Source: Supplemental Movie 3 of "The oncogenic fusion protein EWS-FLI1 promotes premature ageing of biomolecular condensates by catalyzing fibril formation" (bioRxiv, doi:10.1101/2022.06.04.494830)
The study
The authors mix purified recombinant human proteins in a test tube (no cells) and study condensates of the low-complexity domain of the RNA-binding protein EWS (EWS LCD, residues 1-264). They test how other protein domains, including the DNA-binding domain of FLI1, its fusion partner in Ewing sarcoma, affect these condensates.

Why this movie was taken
It is one of a set comparing EWS LCD condensates with different added proteins. The text cites Movies 3 and 4 together for condensates with two control constructs from EWS itself, EWS RRM (RNA-recognition motif) and EWS RRM-RGG2. From that order, Movie 3 is probably EWS LCD plus EWS RRM, but this is not labelled. The matching still images used 25 µM of each protein in 100 mM NaCl; the movie's own conditions are not given. One panel, unlabelled transmitted light (probably bright-field), no fluorescent marker; the round objects are condensates. 301 frames; frame interval and time since mixing not stated. Scale bar at lower right; its printed value is too small to read with certainty (possibly 20 µm).

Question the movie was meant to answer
How do EWS LCD condensates behave over time, including when they meet, in the presence of this control domain?

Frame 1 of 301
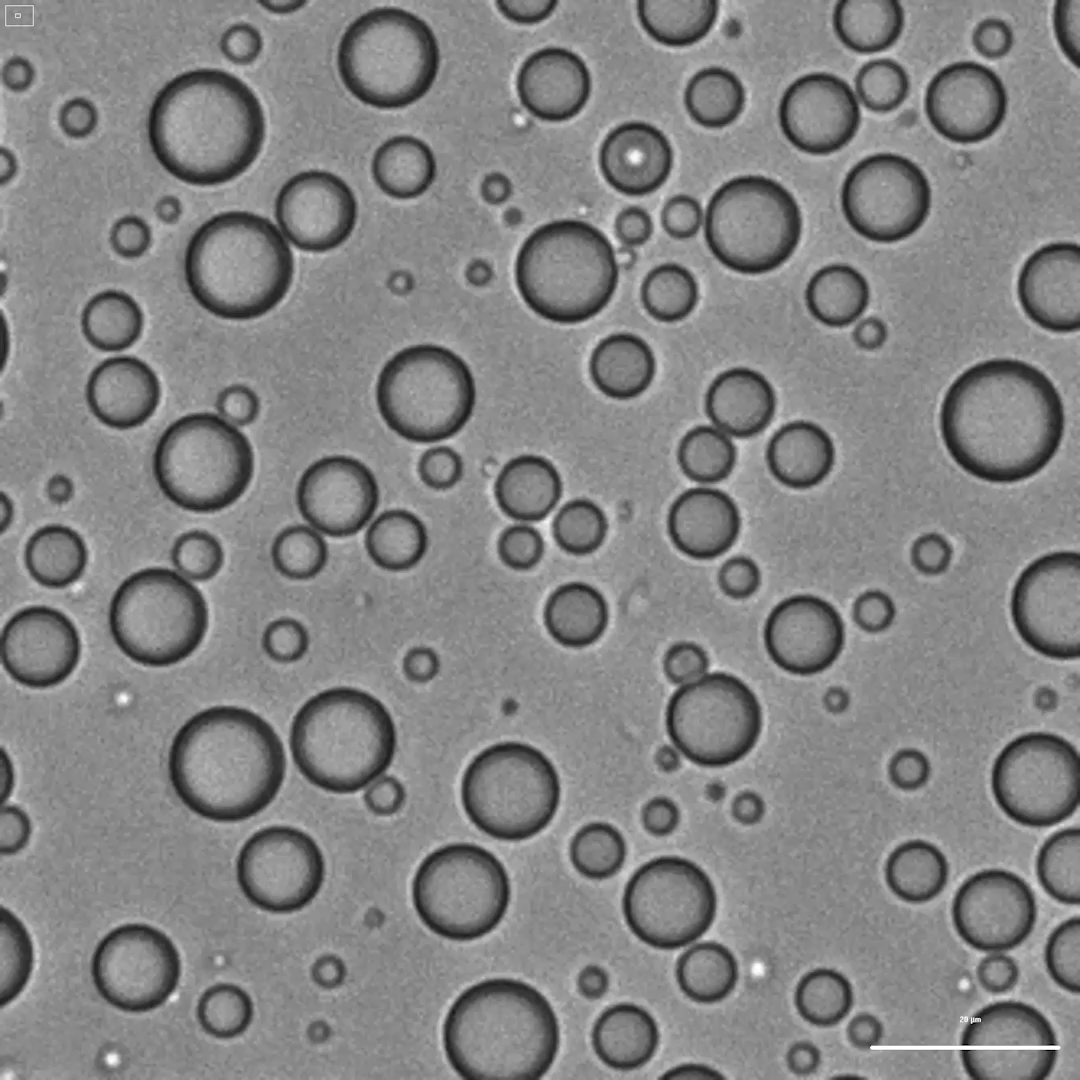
The condensates here are droplets of purified EWS LCD, a disordered chain rich in tyrosine, glutamine, serine and glycine. Many weak, short-lived contacts, driven mainly by tyrosines (PMC10634919), hold the chains together, so above a threshold concentration the protein separates into a dense phase and a dilute one. The partner is probably the folded EWS RRM, a control for the FLI1 DNA-binding domain. Without a label, the movie cannot show whether it enters the droplets.

The experiment asks whether the condensates stay fluid: surface tension should pull two touching liquid droplets into one sphere, quickly if viscosity is low, whereas a gelled network would stall as a dumbbell or clump.

Phase separation is already well advanced. The dense phase forms smooth, round droplets, as expected when surface tension has shaped a fluid, although a droplet can also harden after rounding. Their wide size range, up to roughly 12 µm, probably reflects earlier fusion and growth from the dilute phase. Several neighbours sit edge to edge, and a few outlines overlap slightly, yet each stays round with no visible neck. Unequal spheres resting on one floor overlap slightly in projection when they touch, and a thin film of solution or a height difference could keep them apart, so this frame alone does not show resistance to fusion.

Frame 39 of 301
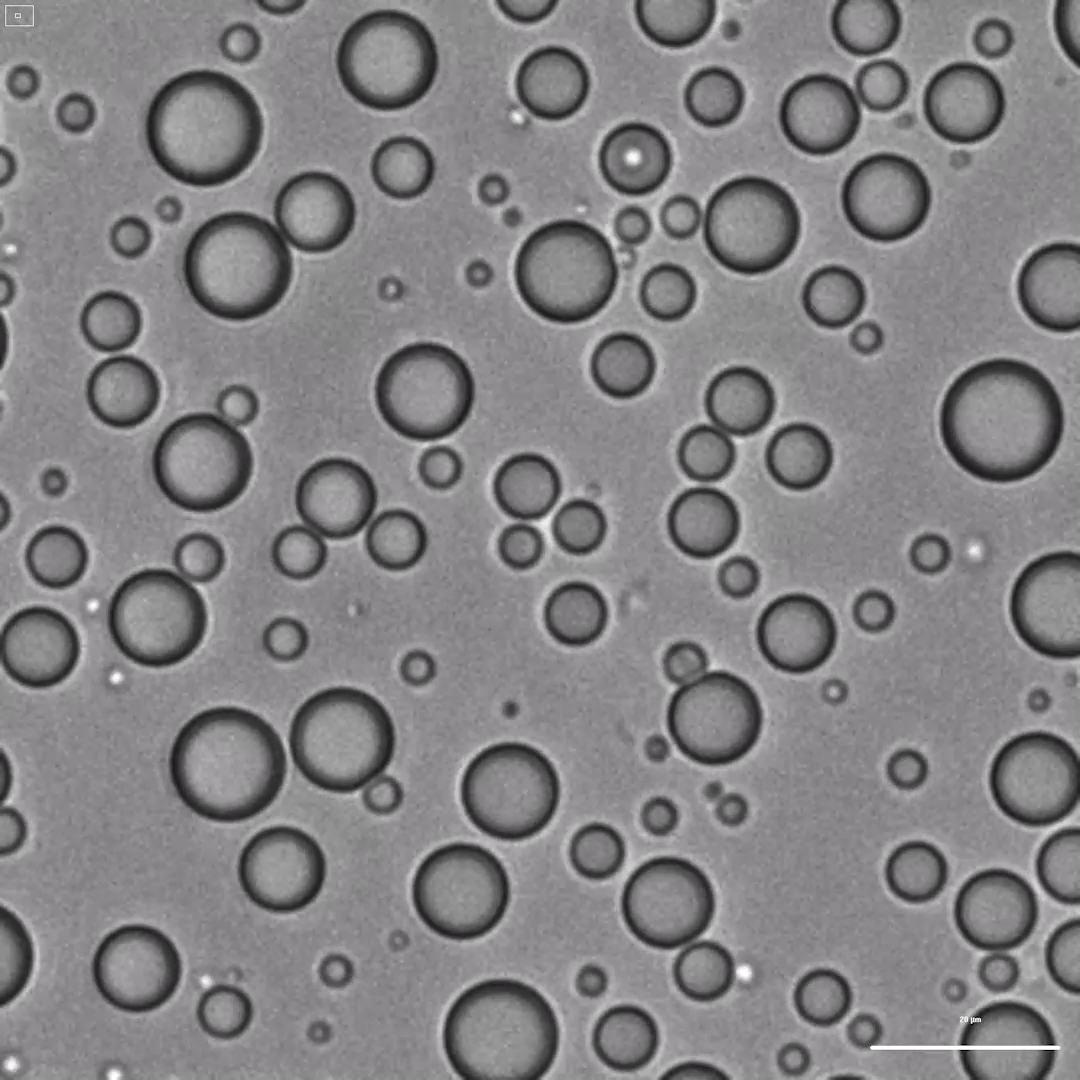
The droplets mostly sit side by side without merging, but the dense phase is already shown to be liquid: a medium-sized droplet absorbs a tiny one. The tiny droplet reaches its rim by about frame 15 and vanishes between frames 23 and 24, and in that same step the medium droplet becomes about 1% wider and stays so. A lasting gain in volume argues against a mere slip out of focus. Another tiny droplet touches the rim of the adjacent droplet near frame 20 but moves off again by frame 40, so contact does not always lead to joining.

Most droplets, large and small, keep their places. A few, mainly tiny, wander by up to about 1.6 µm, while others just as small stay still, so drag alone does not set mobility; adhesion to the chamber floor probably holds most of them. Below a large droplet, a small wanderer drifts up to a fixed tiny one until their edges almost touch, yet the two remain distinct.

The edge-to-edge pairs from the start persist, round and neckless. A thin buffer film, adhesion that prevents closer approach, or a height difference could keep their dense phases apart. Other droplets keep their size, so exchange with the dilute phase is near balance on this timescale. A few tiny droplets appear, probably by settling into focus.

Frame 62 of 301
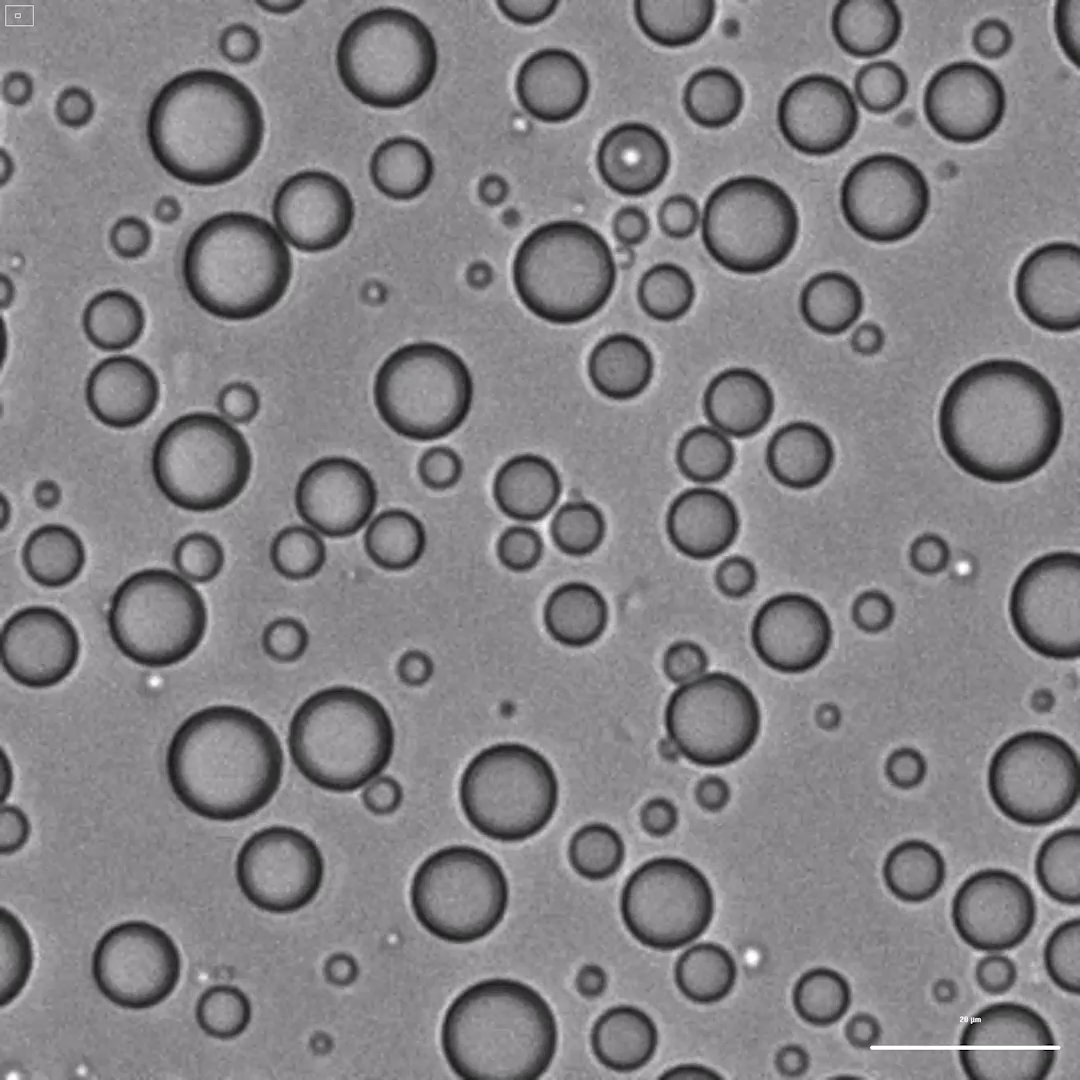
Two of the smallest droplets fuse, and this time the reshaping itself is visible, as expected of a low-viscosity liquid. The pair below a large droplet stays side by side for about a dozen frames, until frame 51. At frame 52 the two are one elongated body, and by frame 53 a sphere, roughly a tenth wider than the larger partner. This rules out one merely sliding over the other.

The merged droplet sits where the tiny partner had been, not at the larger partner's place. The tiny one had not moved since the first frame while the larger one wandered, so the tiny droplet was probably stuck to the floor and anchored the product.

The long wait and quick rounding suggest that the slow step is making contact, probably draining or breaking the buffer film. Once the dense phases join, surface tension reshapes them within one to two frames. Relaxation time rises with size, so larger droplets remain untested.

Another tiny droplet drifts to the rim of the large droplet above and still shows as a separate outline, either touching or at another height. The older edge-to-edge pairs remain round and unfused, which fits a persistent barrier to contact.

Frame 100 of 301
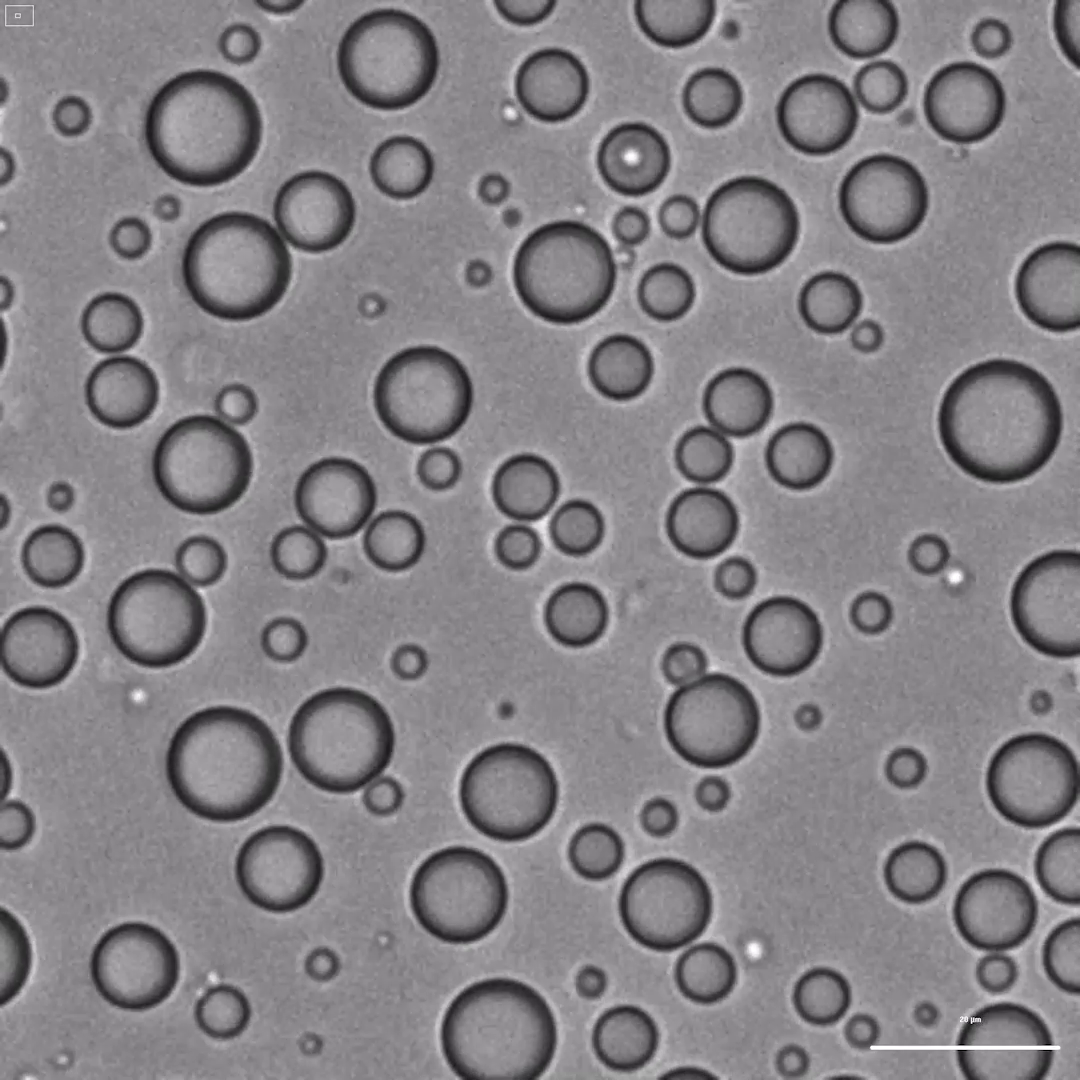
Two tiny droplets are absorbed almost back to back by larger neighbours, again without any lasting deformation. The one pressed against the large droplet's rim is there until frame 89 and gone at frame 90, and the large droplet gains about 0.7% in width, roughly 2% in volume, and keeps it. In the nearby cluster, a medium-sized droplet takes up the tiny body that had hovered around it since the start: it is present at frame 87, absent at 88, and the medium droplet is then about 1.6% wider. These lasting gains favour fusion over slipping under a neighbour or out of focus, although neither neck was caught.

The second tiny droplet is the more telling. It sat at the rim around frame 60, stood clear at 70, returned at 74 and stood clear again at 80 before the final approach. Contact is therefore not sticky, and each touch has only some chance of joining the dense phases, as expected if a buffer film must first rupture. Once it does, the larger droplet is round again by the next frame.

The larger, partially overlapping droplet on the opposite side of the large droplet's rim keeps its outline throughout, so contact there is still blocked. Other close pairs also persist, so fusion between large partners remains untested.

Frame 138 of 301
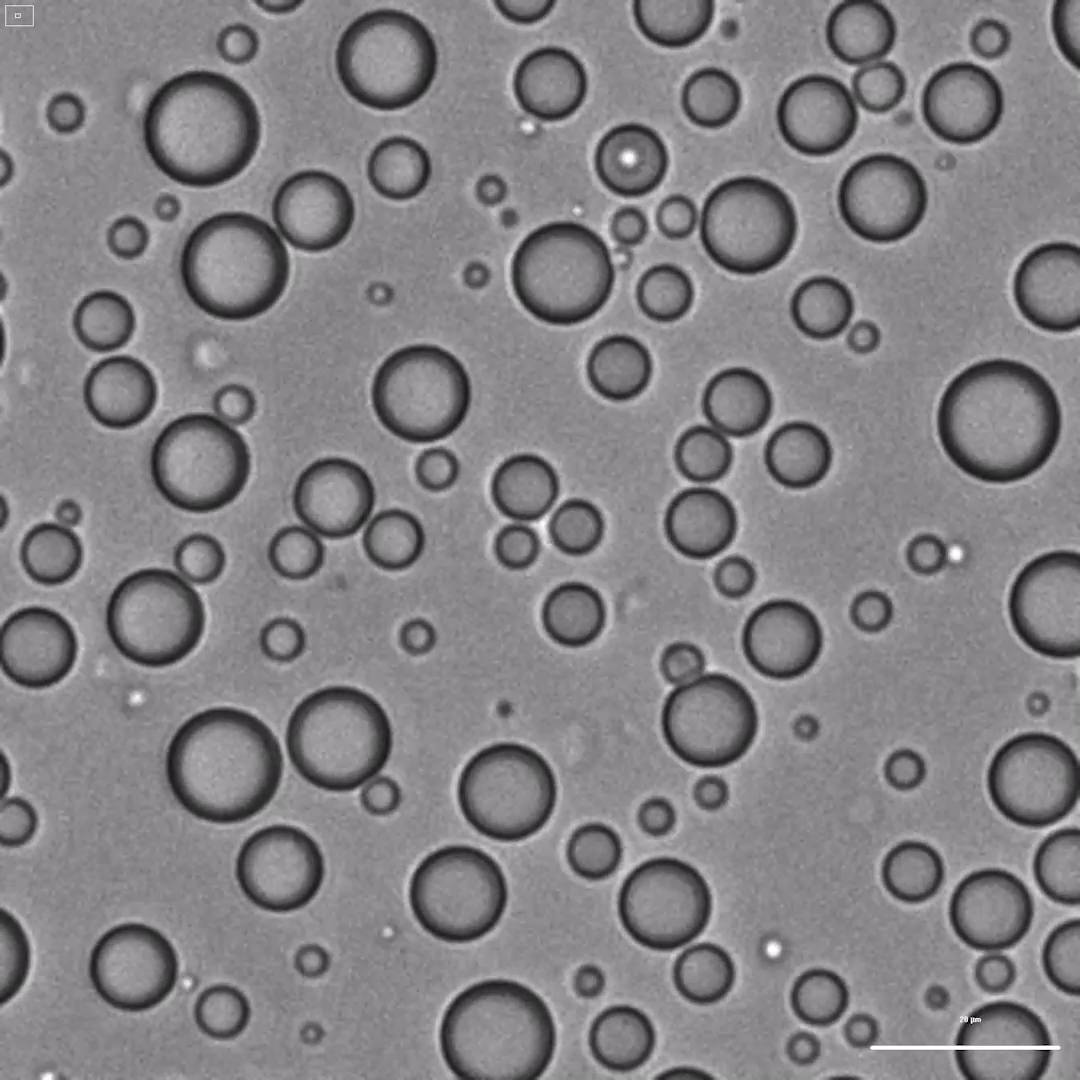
The condensates stay in the slow, pre-contact stage: no droplet pair joins over these 38 frames, and none grows or shrinks. One tiny droplet drifts gradually to the rim of a medium-sized neighbour and, by about frame 132, lies edge to edge with it. A larger encounter forms too, as a mid-sized droplet closes a narrow gap and meets a smaller one already beside a third. All keep separate round outlines, so proximity again does not bring prompt merging.

Contact also appears non-adhesive in places: two neighbouring mid-sized droplets move about 0.3 µm further apart without stretching or a bridge. Their dense phases were therefore probably never joined, which favours a buffer film over a gelled neck as the obstacle. The large overlapping pairs are unchanged, and most of their members do not move, so adhesion to the floor may also keep neighbours from pressing together. After the earlier handful of mergers, a quiet stretch is what rare, chance contact would give; it cannot by itself show hardening with age.

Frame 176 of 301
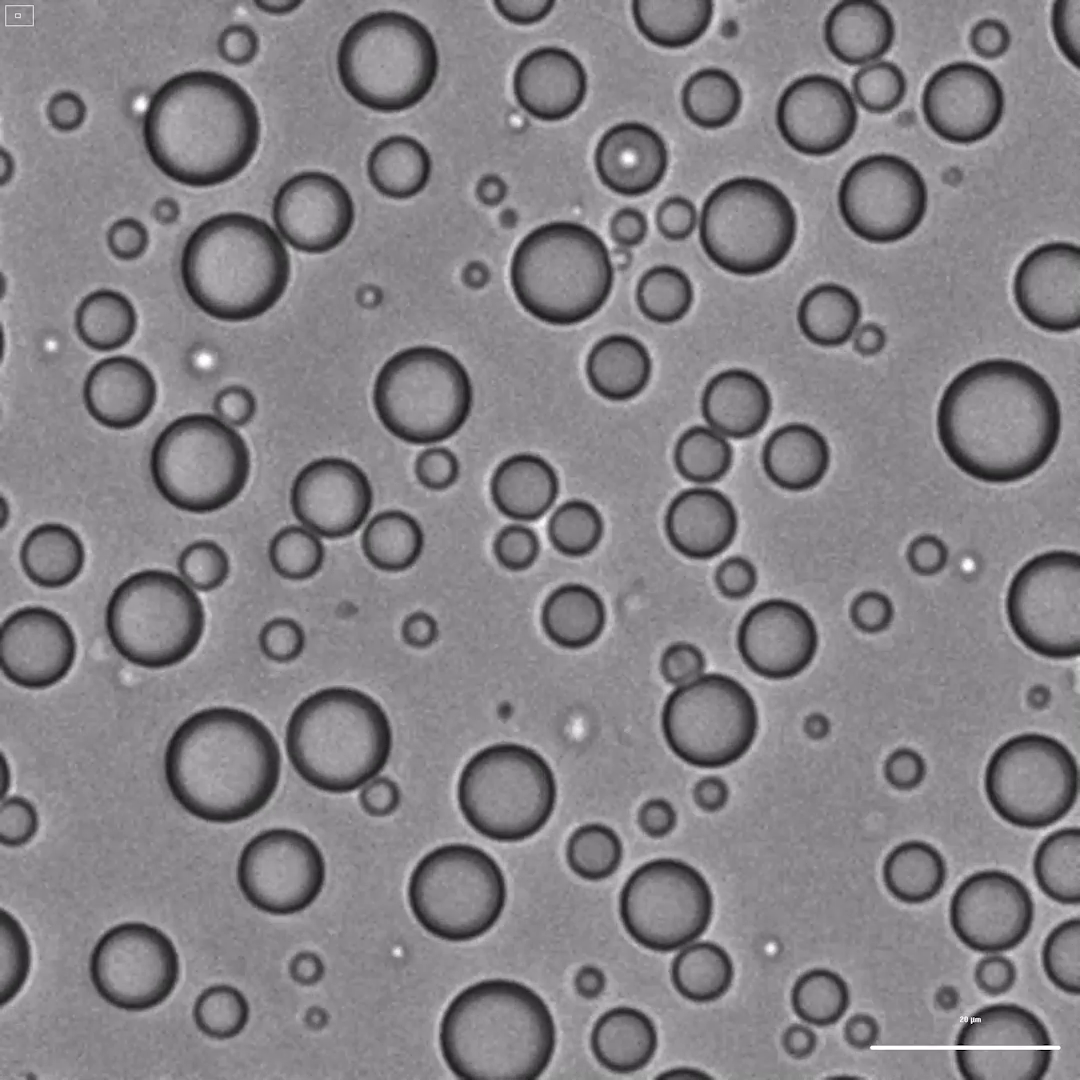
A medium-sized droplet absorbs the tiny one that reached its rim around frame 132. The tiny outline slightly overlaps its neighbour at frames 143 and 144, and at frame 145 only one round droplet remains. It is about 4% wider and stays so, roughly a tenth more volume, so the tiny droplet has truly joined rather than slid underneath. A second, much smaller body at the rim of a large droplet disappears between frames 151 and 152, while that droplet becomes about 0.5% wider, so it was probably absorbed too.

In the first case, about a dozen frames of close contact ended in a single frame. This fits chance rupture of the buffer film, followed by very quick rounding of a liquid dense phase, and speaks against hardening so far.

Elsewhere, another medium droplet closes the gap to a small neighbour and now lies edge to edge with it, without fusing. A small droplet also slides along the rim of a large one by about 1 µm while staying beside it, so these surfaces can move past each other without sticking or joining. Large pairs remain separate, so their fluidity is still untested.

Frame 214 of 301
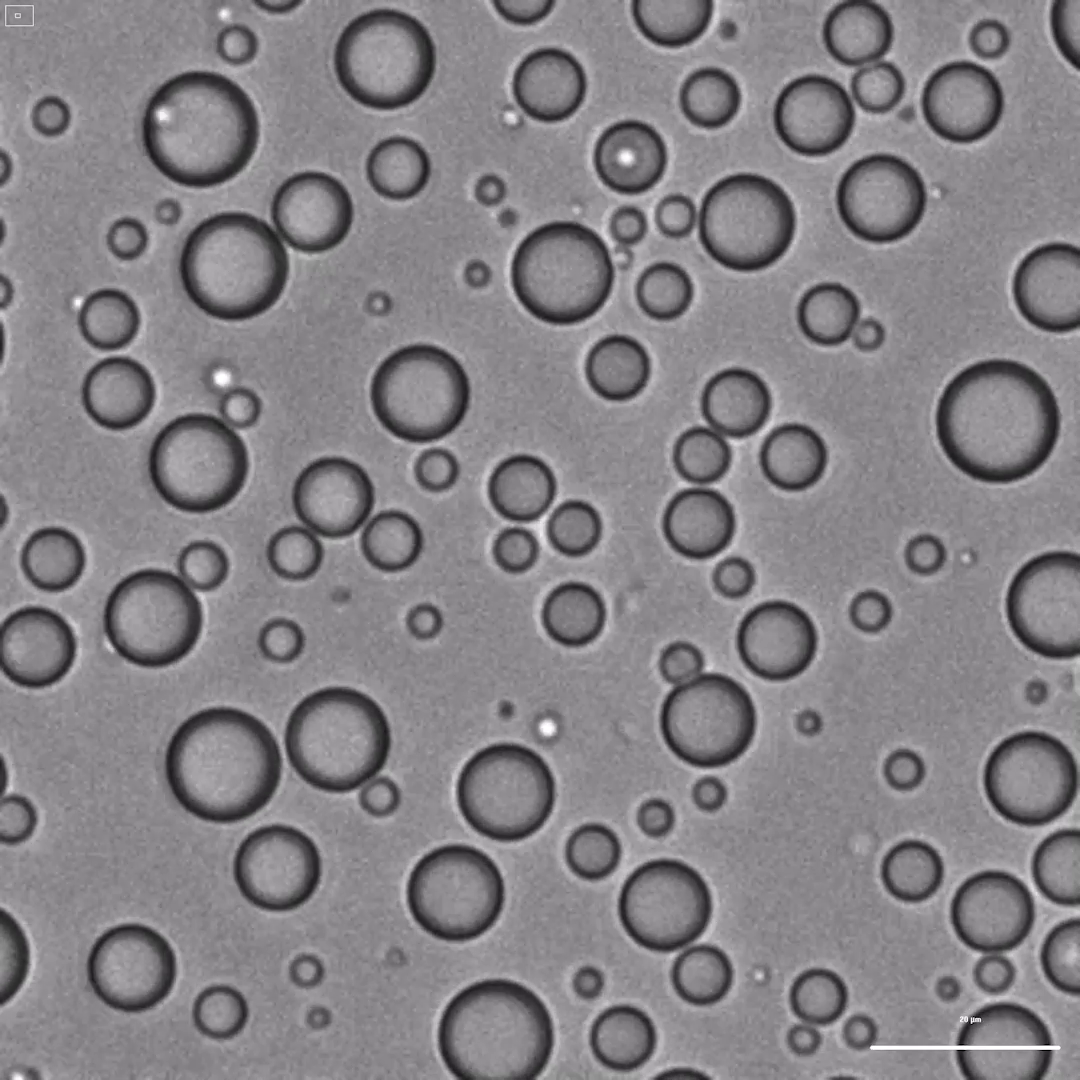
The condensates remain in the slow pre-contact stage: no pair visibly fuses over these 38 frames, and droplet sizes hold steady, so there is still no sign of ripening through the dilute phase. The small droplet at the rim of a medium one stays edge to edge throughout, longer than the roughly dozen frames before the clear merger at frame 145. Such variable waiting suits chance film rupture, although this pair could also sit at slightly different heights. Another small droplet, which wanders, comes fully up to the rim of a second medium droplet and is also still separate.

Height clearly matters for some of the smallest bodies. One bright spot moves from beside a large droplet to within its outline, yet remains distinct, so it probably lies above or below it rather than having fused. Another bright spot gives way to a faint, tiny dark outline at nearly the same place, consistent with a small droplet drifting into focus. A tiny droplet's disappearance at a rim is therefore not proof of fusion unless the survivor also gains width. Large neighbours keep separate round outlines, leaving their fluidity untested.

